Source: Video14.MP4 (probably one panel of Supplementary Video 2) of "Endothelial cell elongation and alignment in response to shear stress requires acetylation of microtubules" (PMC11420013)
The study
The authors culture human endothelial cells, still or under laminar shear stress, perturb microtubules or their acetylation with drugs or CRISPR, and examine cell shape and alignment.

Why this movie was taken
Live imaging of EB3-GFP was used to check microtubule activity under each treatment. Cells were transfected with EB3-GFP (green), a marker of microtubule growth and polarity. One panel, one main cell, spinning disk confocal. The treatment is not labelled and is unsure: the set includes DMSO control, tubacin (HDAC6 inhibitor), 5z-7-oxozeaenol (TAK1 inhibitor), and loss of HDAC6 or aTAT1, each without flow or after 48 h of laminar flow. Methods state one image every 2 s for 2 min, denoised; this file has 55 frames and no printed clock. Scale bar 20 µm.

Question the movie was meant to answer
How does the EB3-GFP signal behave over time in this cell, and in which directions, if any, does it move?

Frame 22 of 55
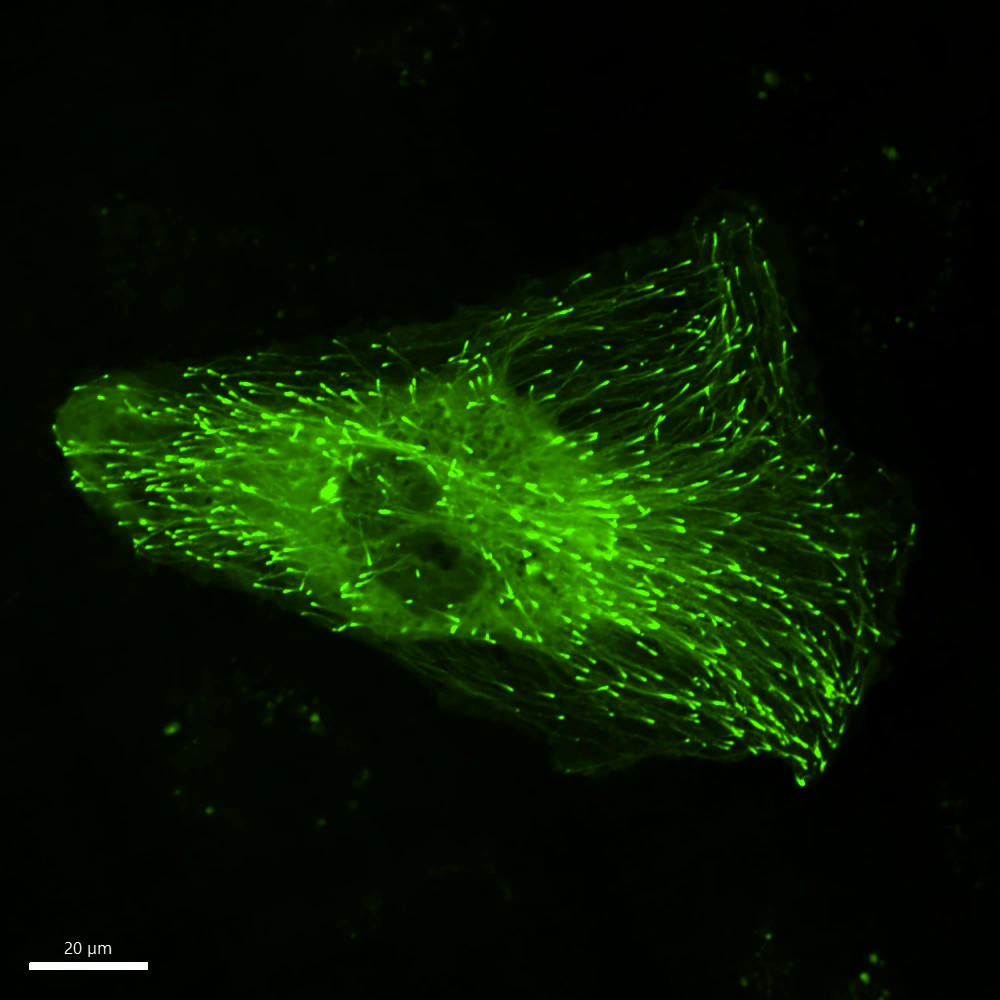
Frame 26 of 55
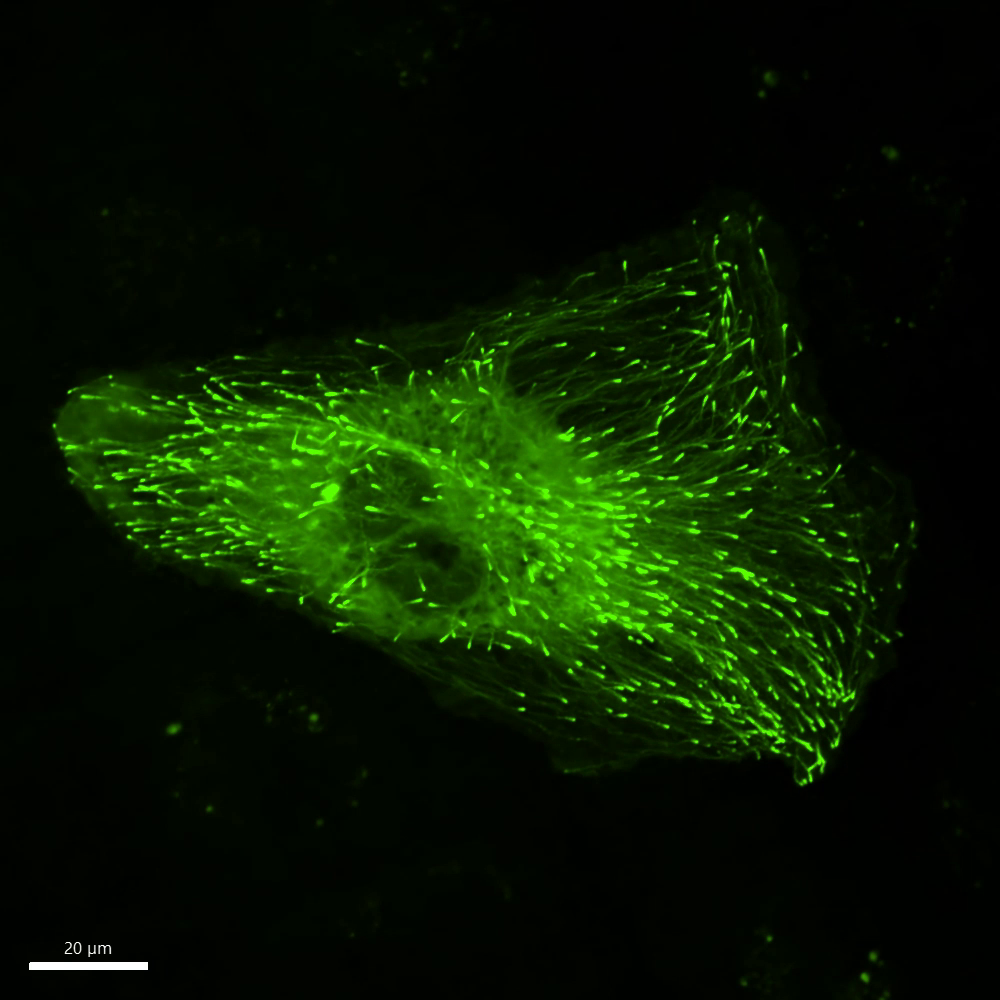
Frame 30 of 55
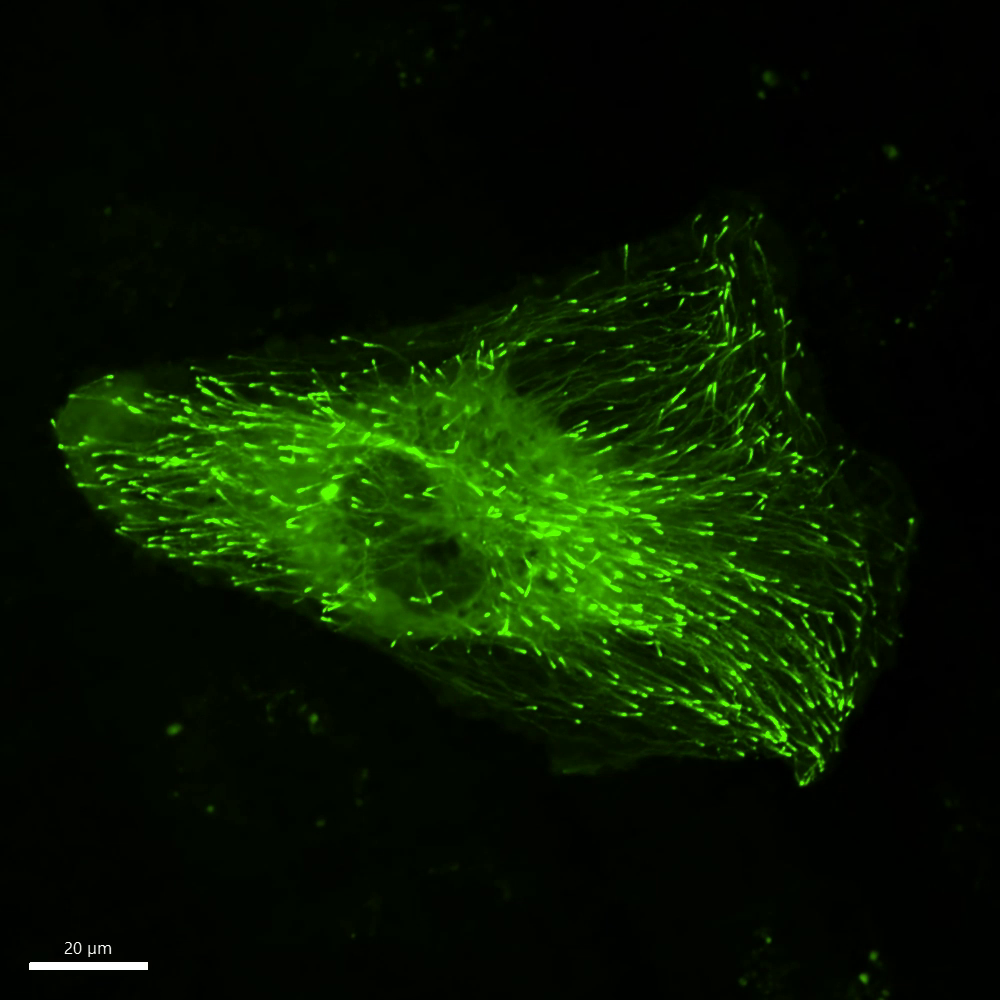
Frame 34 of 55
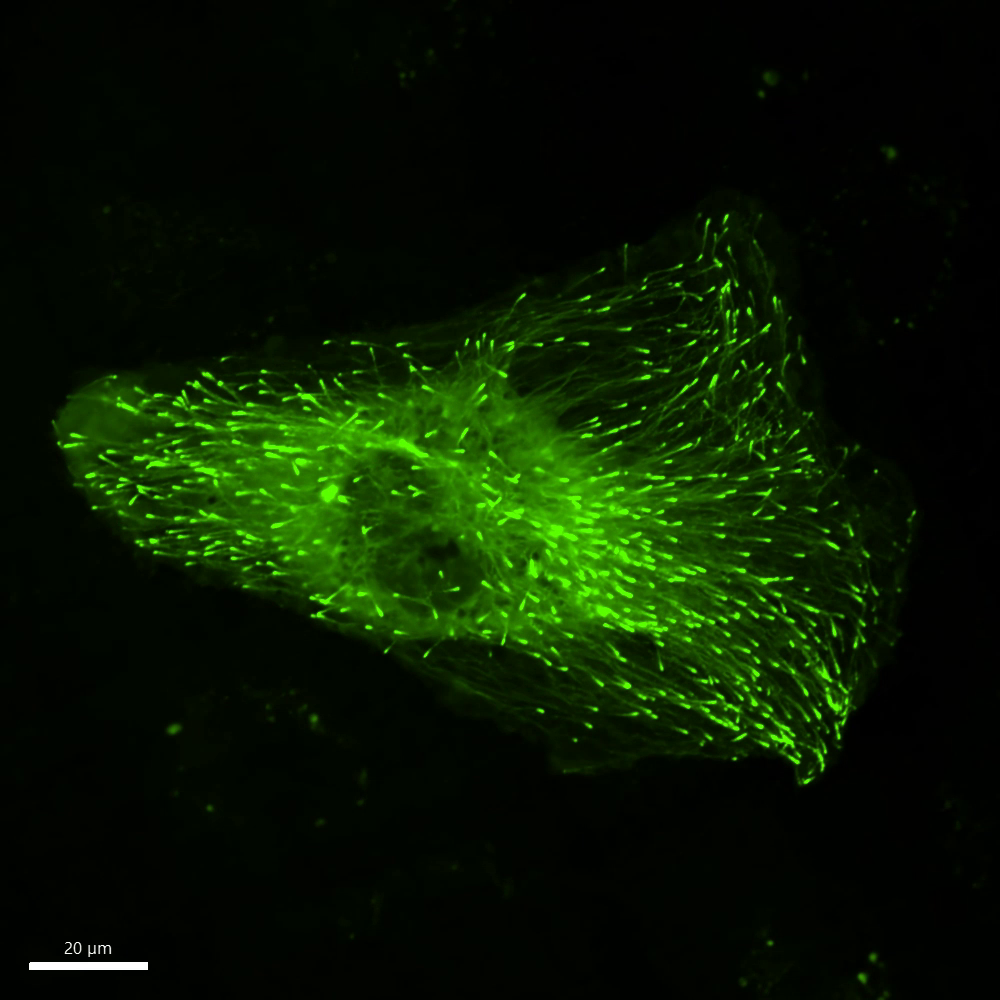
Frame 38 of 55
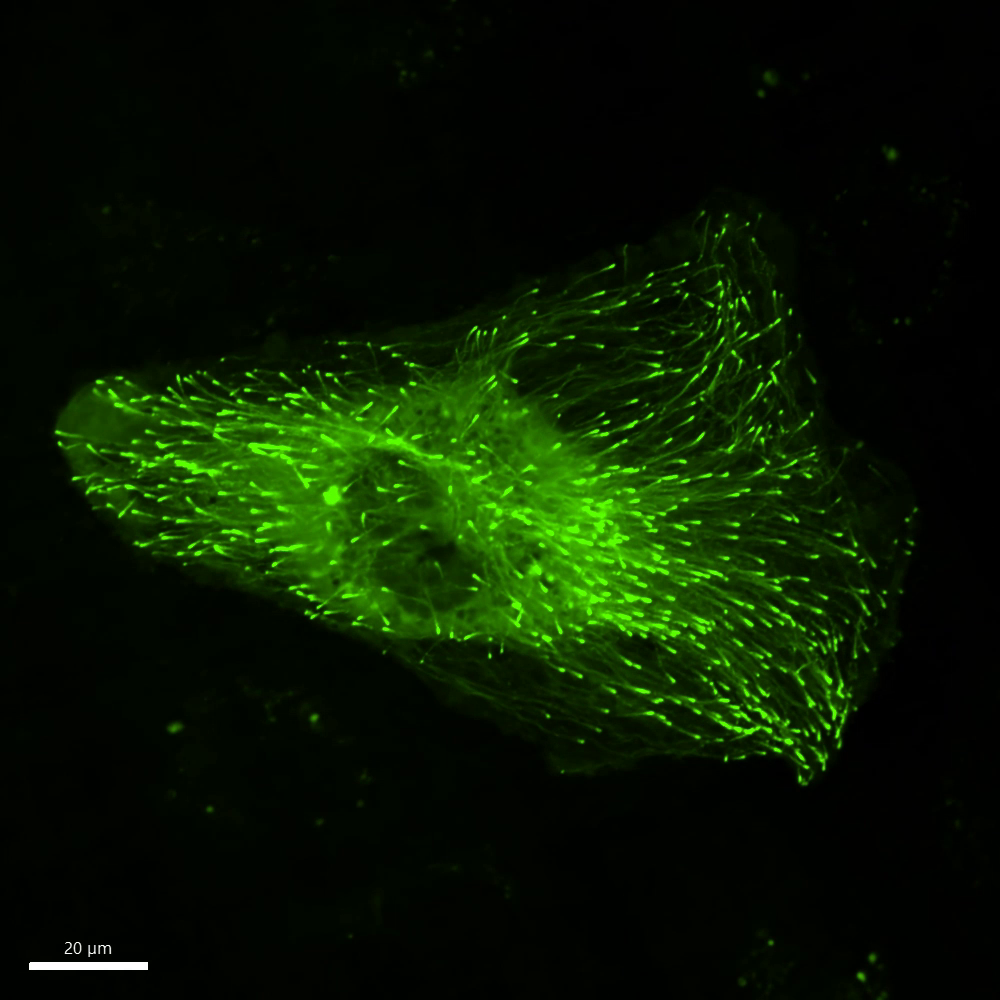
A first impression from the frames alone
An internal border, not the cell edge, seems to decide whether a crosswise end dies or turns onto the long axis. Seen: crosswise comets line up nearly abreast at the lower perinuclear border around frames 24 to 27, and above the nucleus around frames 33 to 42. Some then dim and vanish 5 to 10 µm short of the edge. Others bend parallel to the flank and resume growth toward the fan (below the nucleus in frames 46 to 54, above it in 42 to 46). Established: microtubule ends can stall or bend at actin bundles and can follow other microtubules. Inference: an inner boundary, such as longitudinal actin bundles or a steep drop in cell height, filters crosswise growth and could maintain the elongated array without cortical guidance. That would be a possible route to alignment, which the study examines. Only a few ends were followed and the treatment is unknown.

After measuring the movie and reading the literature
Microtubule tips slow beyond the cell-body shoulder
In one endothelial cell, 17 of 20 microtubule tips growing sideways out of the thick cell body slowed, by about half on median, just past its border, but it is not shown that this border kills or turns crosswise tips, and the pattern did not clearly repeat in other movies.

The tests that would prove an internal filter could not be run: the movie has no actin or membrane label, no z-stack and no perturbation. The tests that could be run only partly support it, and in one cell.

The cell is polarised, with EB3 comets radiating from a thick body into thin flanks and a fan. By shape it matches the Control, Flow still in Supplementary Figure S1E, so it is probably an untreated cell after 48 h of flow.

What is seen: tips leaving the body sideways slow. Of 20 followed across the border, 17 slowed, with the median falling from 0.32 to 0.16 µm/s; 16 of the 20 were in the upper flank. Kymographs show the kink. At 6-9 µm from the cell edge, tips inside the border grew at 0.295 µm/s and those outside at 0.203 (12 v 28 tips, p=0.009), so nearness to the edge alone does not explain it. Nine of 19 flank crossers fell below half speed against 3 of 84 fan crossers.

What goes against a crosswise filter: loss per micrometre is higher outside than inside but does not peak at the border, and intervals overlap. Only one clean bend was seen below, 6 µm beyond the border; two upper bends head to the left pole, not the fan. Lengthwise tips in the upper flank are also slower outside. At matched edge distances of 4-10 µm, flank tips are no slower than fan tips. Stalls do not favour visible microtubule lines. The slowing shrinks at higher border thresholds, and some groups that never cross the border also slow with time.

The simplest reading is fast growth in the cell-body zone, then ordinary peripheral speed with pauses. Projection on the sloping shoulder is a live rival: upper-flank contrast drops at 2.5-4 µm where tips are slowest, and 11 of 50 ending tips dimmed first, though 21 slowed first.

No clear repeat was found in five other movies. Of two testable ones, Video15 slowed equally in all directions and Video10 only mildly.

I found no such map in the paper. The nearest work opened, PMC6698575, compares EB3 growth between fibroblast interior and margin. What is left as new is a speed step at the body shoulder in one cell. Fast z-stacks with LifeAct, in control cells with and without flow, would decide whether it is real in three dimensions and whether actin lies there.

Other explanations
1. Crosswise-selective barrier or filter (actin bundles, or steering by existing microtubules), 0.2. Needs an actin label and removal, or a border peak in loss or turning. The first cannot be run. The second found no border peak in loss, and turning had too few events to tell. For: flank/pole contrast here. Against: lengthwise tips slow too in the upper flank; 16 stall sites show no enrichment on visible lattice lines (mean percentile 0.57, chance 0.5); the clean bend is 6 µm out; Video15.
2. Projection or focus on the shoulder slope, 0.25. Needs z-stacks; cannot be run. For: a single plane over a sloping body; upper-flank tip contrast falls from 167 to 107 at 2.5-4 µm, the band where tips are slowest; 11 of 50 ending tips dim before slowing. Against: contrast is flat just across the border (upper 149, 164, 167; lower 139, 145, 126); 21 of 50 slow first, 18 together; long stalls stay visible.
3. Ageing, regression to the mean or tracking bias, 0.05. Fan crossers slow by only 8% (n=84) and kymographs show kinks, but several other groups also slow in their second half.

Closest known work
PMC6698575 (passages opened) is nearest: EB3-RFP comets in 3T3 fibroblasts at 2 s per frame, inner cytoplasm v cell margin, with slightly longer growth inside. Same: zonal comparison of EB3 growth. Differs: zones set by the cell edge, growth called nearly uniform, no shoulder border. It cites Komarova 2002 (not opened) on persistent interior growth and boundary effects.
PMC1971230 (passages opened): in elongating myoblasts most ends stop at the cortex and are captured; without EB3 they grow on and bend. Differs: the decision is at the cortex.
Not opened, openings only: PMC4715342 (Arabidopsis encounter catastrophe), PMC5898915 and PMC5665473 (endothelial microtubules).
Left as new: a speed step at the cell-body shoulder, at fixed edge distance, in one endothelial cell.

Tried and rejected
First loss map by instantaneous direction missed stalled tips, so direction over the last 6 px of travel was used. Loss peak at the border: not found. Turning peak: too few events, with swaps. Stalls on visible microtubule lines: no enrichment. Dimming before stopping as a sign of focal exit: minority (11 of 50), not enough to exclude it. Inner border thresholds 90-110: weaker slowing. Flank v fan at matched edge distance: no difference at 4-10 µm, against a special flank brake.

